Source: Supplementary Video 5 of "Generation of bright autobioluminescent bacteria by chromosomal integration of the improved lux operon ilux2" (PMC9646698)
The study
The author mutates and screens the proteins of the bacterial light-producing system (lux genes) in Escherichia coli. The resulting operon, ilux2, is inserted into the chromosome, so the cells make both the luciferase and its substrates and need no added luciferin or antibiotic selection.

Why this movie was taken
It is one of five long recordings of the ilux2 strain (E. coli Top10) on different foods; this one is the liquid sample. A 6 cm covered dish of UHT milk was inoculated with 3×10^6 colony-forming units and not moved afterwards. Single panel, whole-dish view, room temperature, Amersham Imager 600 RGB. The signal is bioluminescence only, 1 min exposure per image, shown in false colour (black, through red, to yellow for stronger light). Light needs metabolically active cells, so it reports living bacteria, not cell number alone. One image per hour; the recording was planned for 48 h, but the usable frames supplied run from 00:00 to 33:00 on the printed clock. Scale bar 1 cm.

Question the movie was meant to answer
How do the position, extent and brightness of the bacterial light in the milk dish change over time, if at all?

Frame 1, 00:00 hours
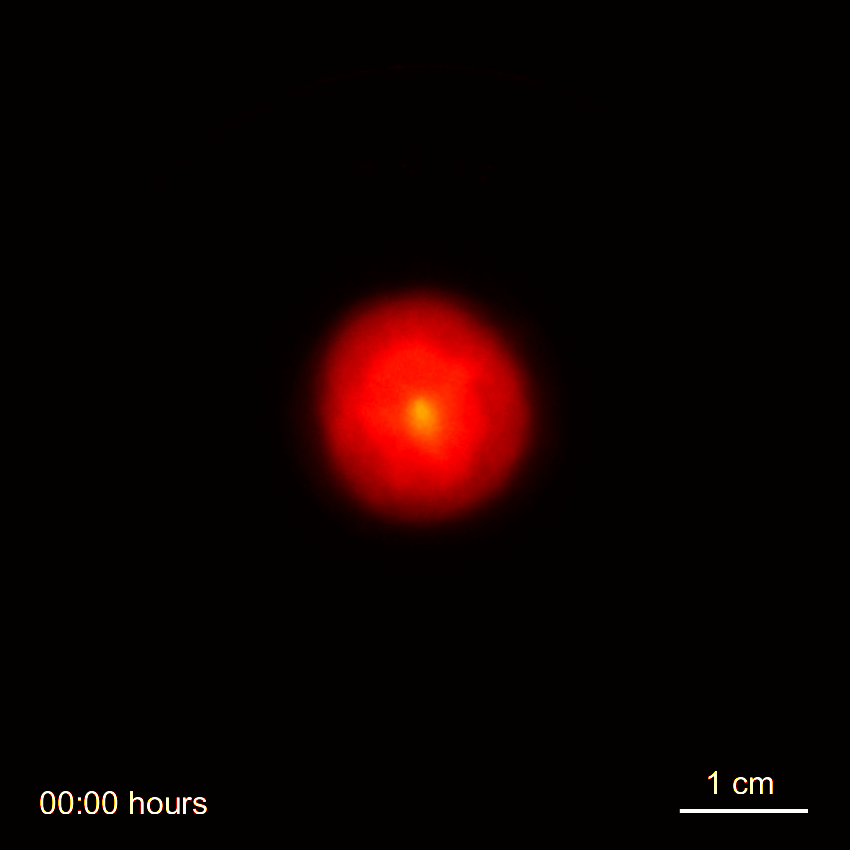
The ilux2 bacteria are already alive and glowing at the first exposure, in one patch near the middle of the dish. Each cell makes its own light: the luciferase LuxAB uses oxygen to oxidise reduced flavin (FMNH2) and a long-chain fatty aldehyde. LuxCDE makes and recycles the aldehyde using ATP and NADPH, and a flavin reductase restores FMNH2. The glow therefore depends on cell number, energy state and oxygen together, and a dim region need not be an empty one.

UHT milk offers amino acids, peptides and other small nutrients with few or no competing microbes. Its lactose is probably no use to Top10, which carries lac deletions. As a liquid, milk also lets cells be carried by flow, sink or possibly swim, whereas on a solid food daughters would stay largely in place. The experiment asks where the active population goes and how strongly it shines when the dish is left still.

The lit patch is about 1.7 cm across and brightest in a small core, with dimmer surroundings and nearly all of the remaining milk dark. This is probably the inoculum drop, densest where it landed and spread by the pouring itself, since there has been no time for growth. Scattering in milk softens its edge, so the true boundary of the cells may be sharper.

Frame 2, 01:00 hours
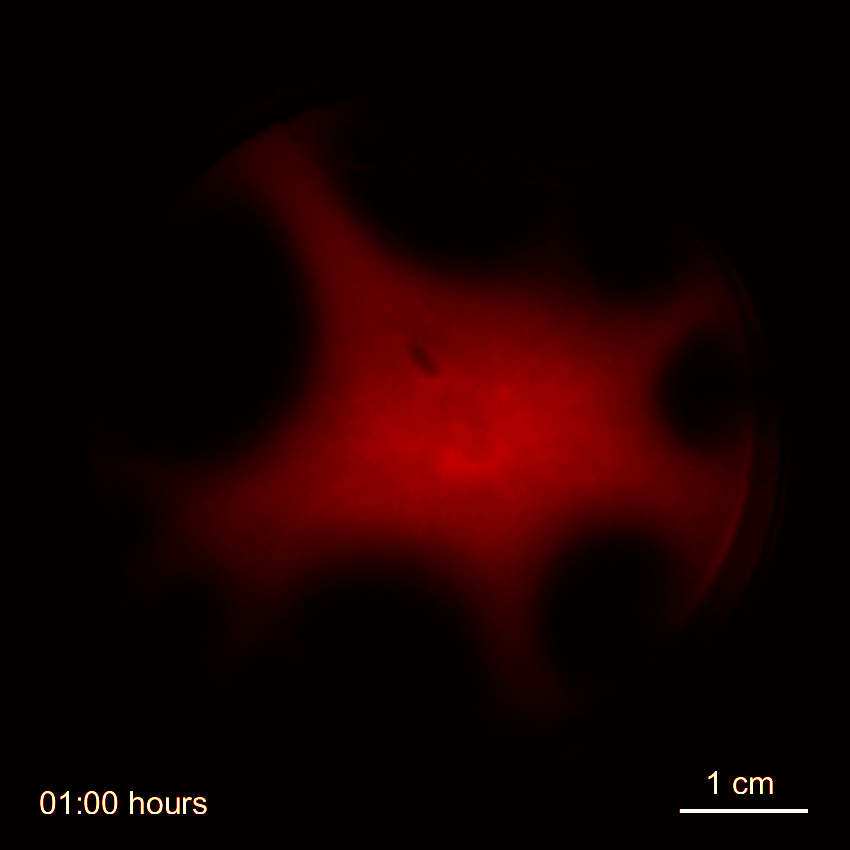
Flow in the still dish has carried the bacteria from their compact patch into a broad web, with arms reaching the dish wall about 2.5 to 3 cm away. Growth cannot explain this, because E. coli at room temperature would manage about one division at most in an hour. Random swimming would typically move cells only a few millimetres in that time.

The shape points to convection. Rounded, nearly dark patches of milk, roughly 1 to 2 cm wide, are separated by glowing ridges, as if circulating milk had swept cells into the boundaries between flow cells. Small temperature differences or evaporative cooling of the surface probably drive it. Bioconvection by swimming cells is possible but untested here.

The bright core has gone because the same cells now lie under about three to four times the area. Yet the light summed over the dish is roughly one and a half times the starting value, so dilution is not the whole story. Cells may shine more strongly once they leave a crowded, perhaps oxygen-poor drop, or warm up in the dish, and more light may escape when they are spread out; growth alone would add less.

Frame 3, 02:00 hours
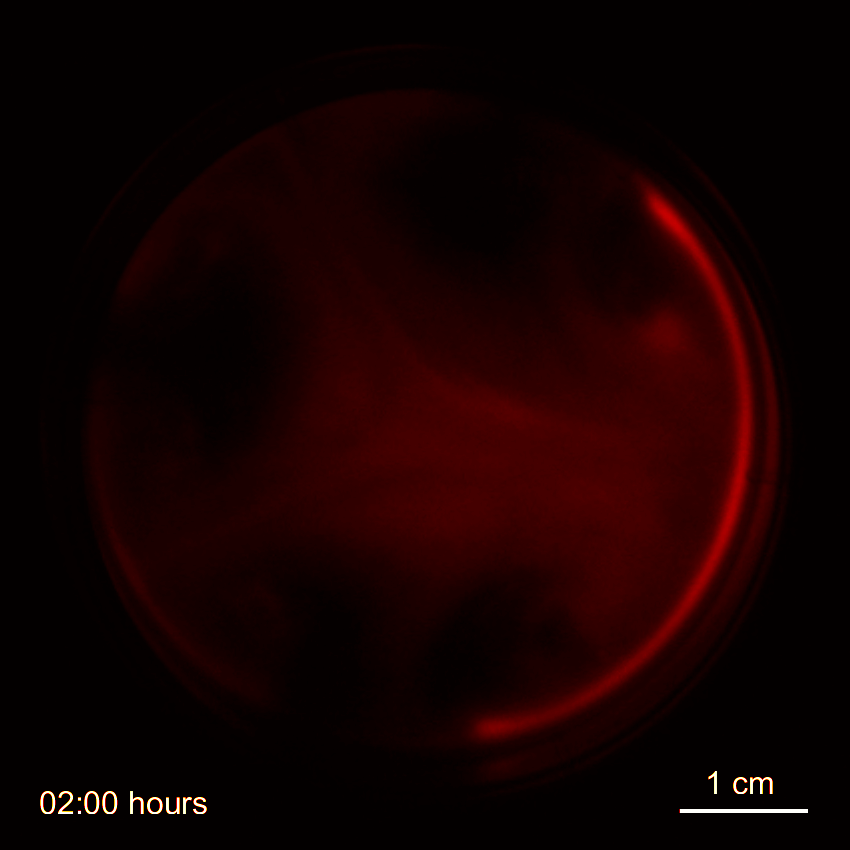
Active bacteria have now gathered along the dish wall, where a sharp glowing band only 1 to 2 mm wide follows about a third of the rim. It lies on the side where last hour's arms had reached the wall and left a faint edge. A doubling or less of growth cannot account for a band this bright and narrow, so the flow probably delivered cells to the milk's edge and trapped them in the meniscus. Oxygen enters that thin layer easily, so LuxAB may also make more light per cell there. The band's abrupt ends favour a real local population over light scattered along the wall.

Elsewhere the cells are still being mixed. Several dark patches have partly filled, the ridges have faded into thin streaks, and the middle is much dimmer. Further dilution and loss of cells to the rim fit this, but sinking or oxygen depletion in deeper milk could contribute. The dimming alone does not show that cells died.

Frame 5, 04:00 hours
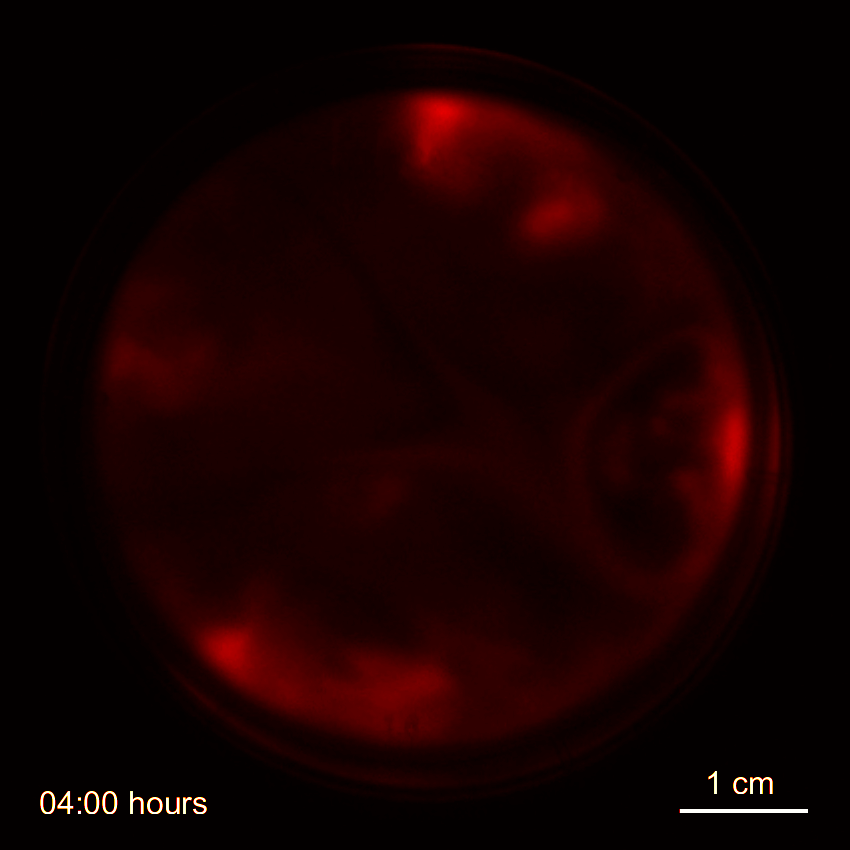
The flow is still redistributing the bacteria, and the rim band proved temporary, so my earlier idea that the meniscus traps cells was too strong. Within an hour the cells of that band had been regrouped into separate patches, some at the wall and some just inside it. By 04:00 the patches at the wall have broadened and extend up to about 1 cm inward, while the glowing ridge through the centre fades. In microtitre wells, luminous E. coli also form shifting aggregates along the liquid's edge, even without working flagellar motors (PMC5990789), so flow need not be the only process grouping cells here.

Beside the wall, a dark pocket has widened from about 1 cm to nearly 2 cm, outlined by a thin glowing edge. Cell-poor milk probably rises or spreads there and pushes cells to its margin. Local death would not readily explain that lit outline.

The summed light fell until 03:00 and then rose by about 30% in one hour, with most of the milk brightening. Division or higher output per cell is therefore probably beginning to show, though cells rising toward the surface could also help. Oxygen depletion is an unlikely cause of the earlier dimming: 3×10^6 cells in several millilitres of milk would respire little of its oxygen in four hours, though dense clusters could differ.

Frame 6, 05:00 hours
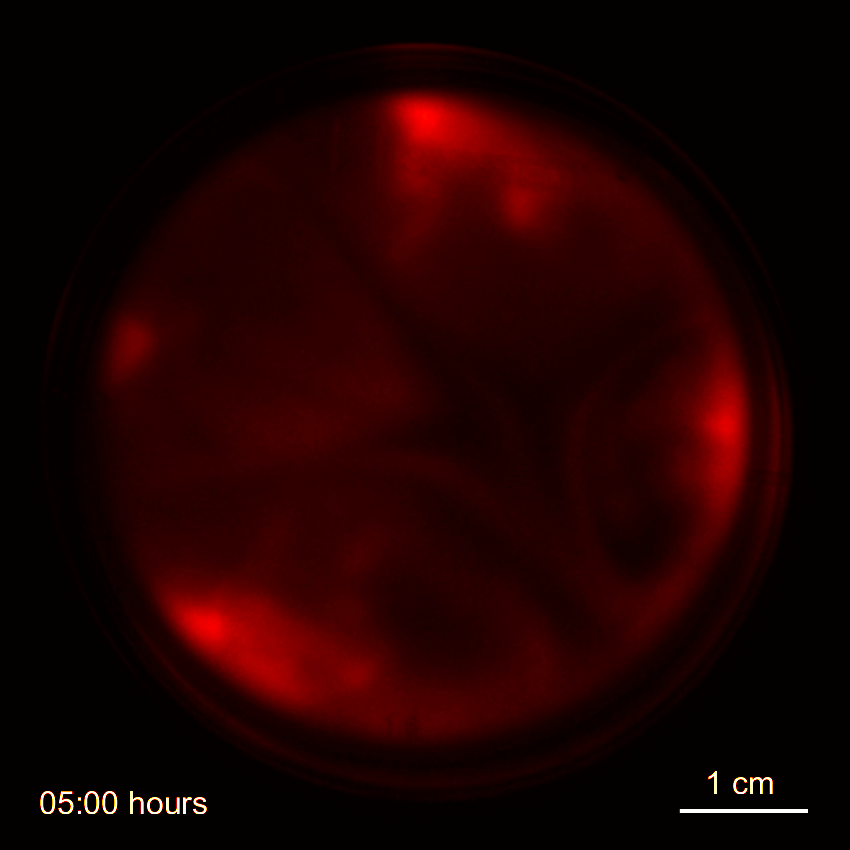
The bacterial population gives off about 50% more light than an hour ago, so the rise that began by 04:00 is gathering pace. The main wall clusters brighten in the same hour as much of the dim milk between them, especially left of centre, so the clusters have not simply gained cells at the interior's expense. Cell division, rising luciferase activity as cells adapt to milk, or both are probably contributing. A gain this large in an hour would need a division time of under two hours if cell number alone explained it, which is quick for E. coli at room temperature. Movement of cells toward the surface could also let more light escape.

Flow is still shaping the pattern, but the main clusters persist and their bright cores shift only about 2 to 3 mm, compared with centimetres in the first hour. The left-hand cluster has tightened against the wall, and the lower one has gathered along it. The dark pocket on the right is partly filling from its wall side as its outline blurs, consistent with active cells being mixed back into cell-poor milk.

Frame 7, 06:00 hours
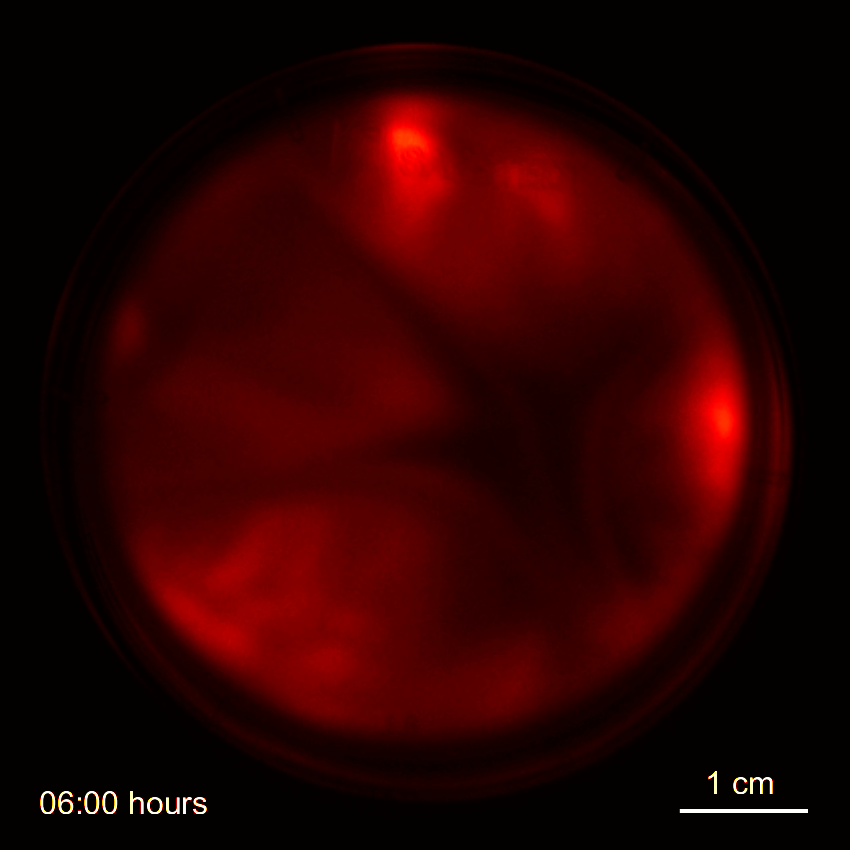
The bacteria are giving off more light for a third hour running, now across most of the dish, which strengthens the case for rising cell number, higher luciferase output per cell, or both. The interior near the upper wall and left of centre brightens while the main right-hand wall cluster stays strong, so cells leaving that cluster cannot account for the gain. Upward mixing could still let more light escape.

Flow meanwhile reshapes individual clusters. The upper one's core moves about 2 mm inward and becomes the brightest spot yet within the spread population, with a tail toward the centre. The lower-left cluster loses its core and spreads 1 to 2 cm inward, probably as circulation stirs its cells into neighbouring milk. The small left-hand cluster fades.

Dark seams meeting near the centre persist while the milk beside them brightens. They probably mark currents of cell-poor milk that keep mixing incomplete, so my first-hour picture of cells collecting at flow boundaries does not apply to every boundary.

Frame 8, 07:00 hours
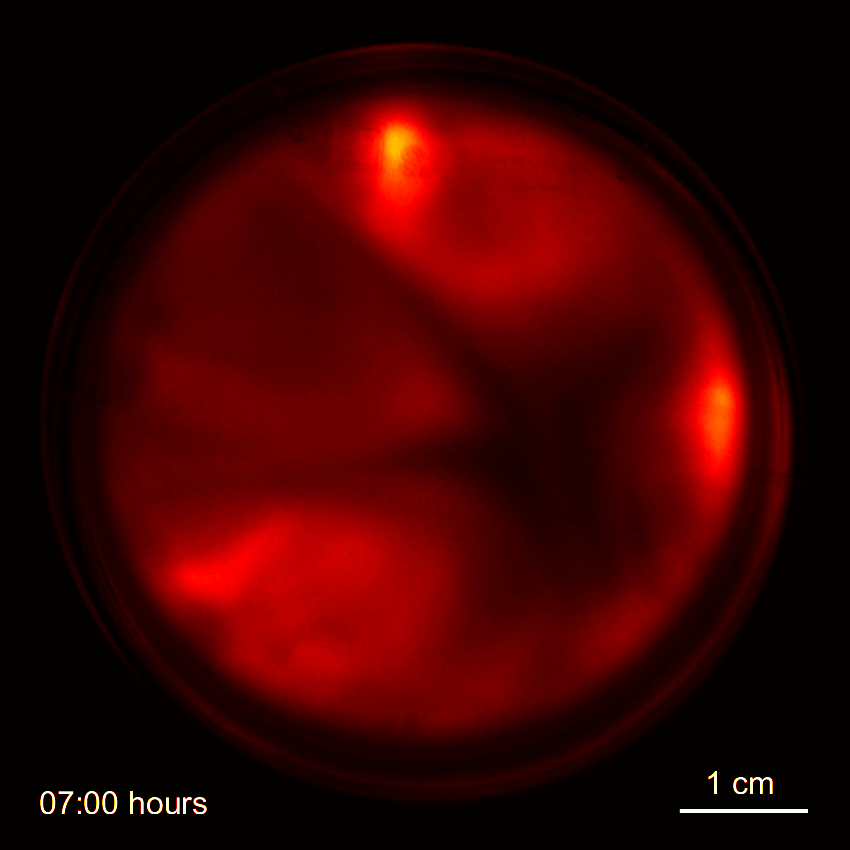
The bacteria are producing more light for a fourth hour running, and the gain now includes both the dense clusters and the dim milk between them. The upper cluster reaches the strongest signal so far and the right-hand wall cluster also brightens, while the left half of the interior glows more. A rise this sustained and widespread fits a growing population, probably with higher luciferase output per cell as well. Upward mixing alone is becoming less likely, though light cannot be converted directly into cell number.

Flow is still regrouping cells within each region. At lower left, the wall band disappears and a bright wedge about 1 cm long forms, pointing inward from the wall, so the loss of that core an hour ago was temporary. In the upper region, the separate patch merges into a glowing arc around a dimmer centre, probably tracing a circulation cell. The pocket that opened beside the right wall at 04:00 has filled from the wall side, and the darkest milk now lies just inside its old outline, where the central seams meet. Those seams barely move, suggesting steady currents that keep neighbouring populations partly separate as they brighten.

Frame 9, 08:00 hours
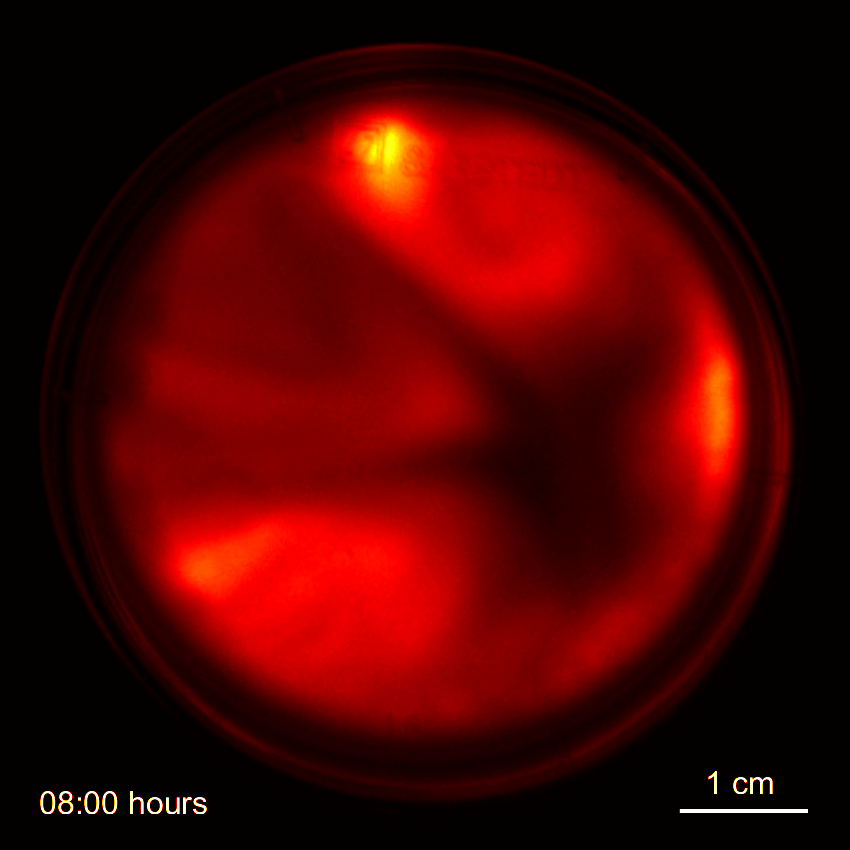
The bacteria now brighten largely in place, the clearest sign yet that growth, higher light output per cell, or both are overtaking transport. The lower-left population gains most broadly: its wedge holds position against the wall and intensifies, while the milk around it brightens over about 2 cm. The upper cluster also strengthens and widens, and its arc keeps its shape. Neither gain comes with a matching loss elsewhere.

Cells multiplying at similar rates everywhere would preserve such a pattern, because dense regions add the most light while cell-poor ones stay dim. That could explain why the pocket now lying where the seams meet, right of centre, is still nearly dark, although low activity there is not excluded. It is not the wall pocket of 04:00, which has filled.

Flow has slowed or become steadier, but has not stopped. The right-hand wall cluster stretches a few millimetres along the wall with little gain at its peak, probably because its cells are being spread out. At lower left, small dim spots blur into faint streaks, consistent with local stirring.

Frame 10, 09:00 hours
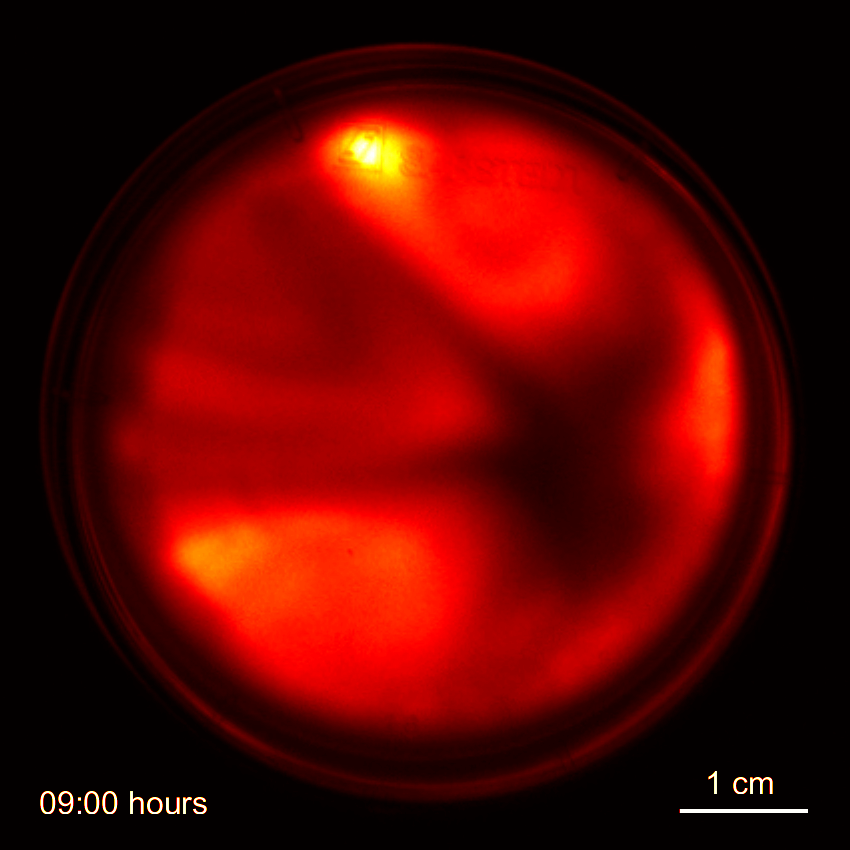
The bacterial population keeps brightening largely in place, now for a sixth hour. The lower-left population intensifies across about 2 cm while keeping its outline, and the dim interior to its upper left rises too. Such a parallel gain in dense and sparse regions fits continued division, with higher luciferase output per cell possibly adding to it. The wedge and milk beside it now differ less, and the faint streaks have blended away, so local stirring is evening out cells within this region.

The right-hand wall cluster is the exception: its peak dims slightly as its glow widens inward. Spreading of its cells probably offsets their growth. Local oxygen shortage is less likely, since the much brighter upper cluster still gains light as its core shifts 1 to 2 mm along the wall.

The pocket right of centre stays nearly dark, and its borders have hardly blurred. Exchange with neighbouring milk therefore remains slow, and any cells there are still too few or too inactive to show strongly.

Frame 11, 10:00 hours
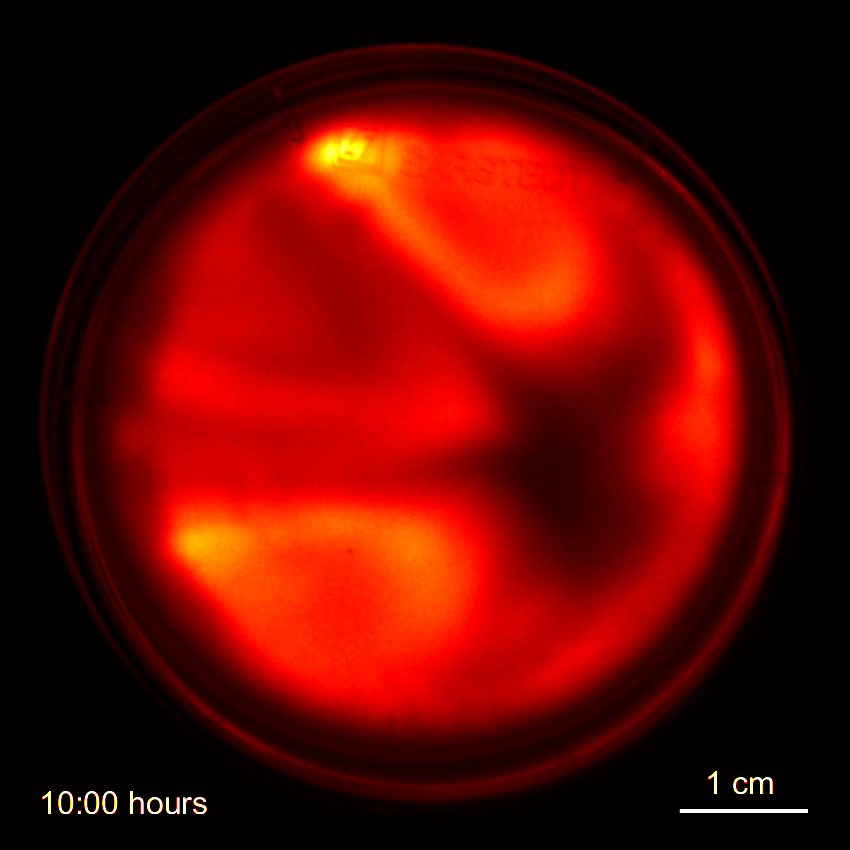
The bacteria keep producing more light, with the gain now clearest in the sparse milk of the left interior, which brightens throughout while its faint streaks and seams stay in place. Continued division, perhaps with higher luciferase output per cell, explains this better than transport, because the neighbouring populations do not shrink to supply it.

Within the lower-left population, flow is rebuilding structure: a brighter arc runs from the wall core along its inner margins, around a centre that gains little. My view an hour ago that stirring was evening out this region was therefore premature. The arc resembles the upper loop, whose inner end also brightens, so both probably trace circulation that carries cells around a slower or cell-poorer middle. Oxygen shortage in that middle is possible but untested.

The upper core slides 2 to 3 mm along the wall and its peak weakens slightly, while the right-hand cluster spreads along the wall and loses peak brightness again. Both fit redistribution rather than death. The dark pocket persists.

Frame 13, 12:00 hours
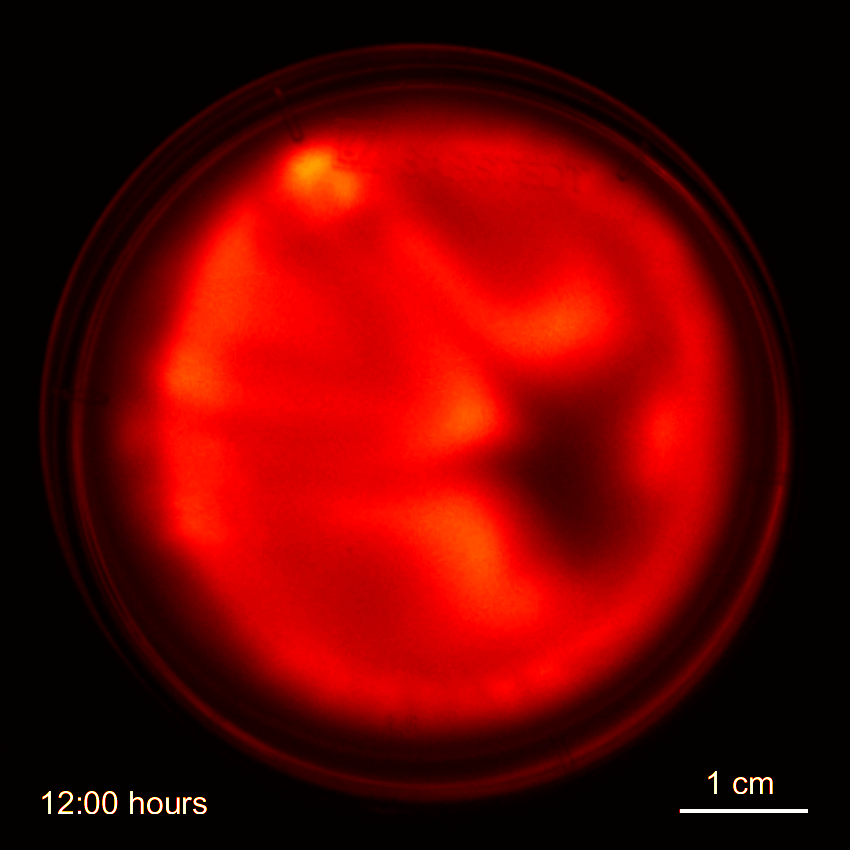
The bacteria in the most crowded milk are now losing light while sparser populations gain it, ending the shared rise of earlier hours. The lower-left population dims first, by 11:00, in its wall core and middle. The middle of the upper loop also fades, and the upper core, still strong at 11:00, weakens by 12:00 as it slides about 3 mm along the wall. The left interior and left wall brighten, so mixing probably explains part of this evening-out.

The strongest glow away from the walls now lies where populations face the dark pocket: the inner end of the upper loop, the central tip, the lower arc and a spot on the right. These fronts have moved a few millimetres toward it. Cell-poor milk there may still hold oxygen, which LuxAB and respiration need, while crowded cells have used theirs. My 04:00 doubt about oxygen depletion applied to the small inoculum and may no longer hold. Converging flow remains an alternative, and dimming need not mean death.

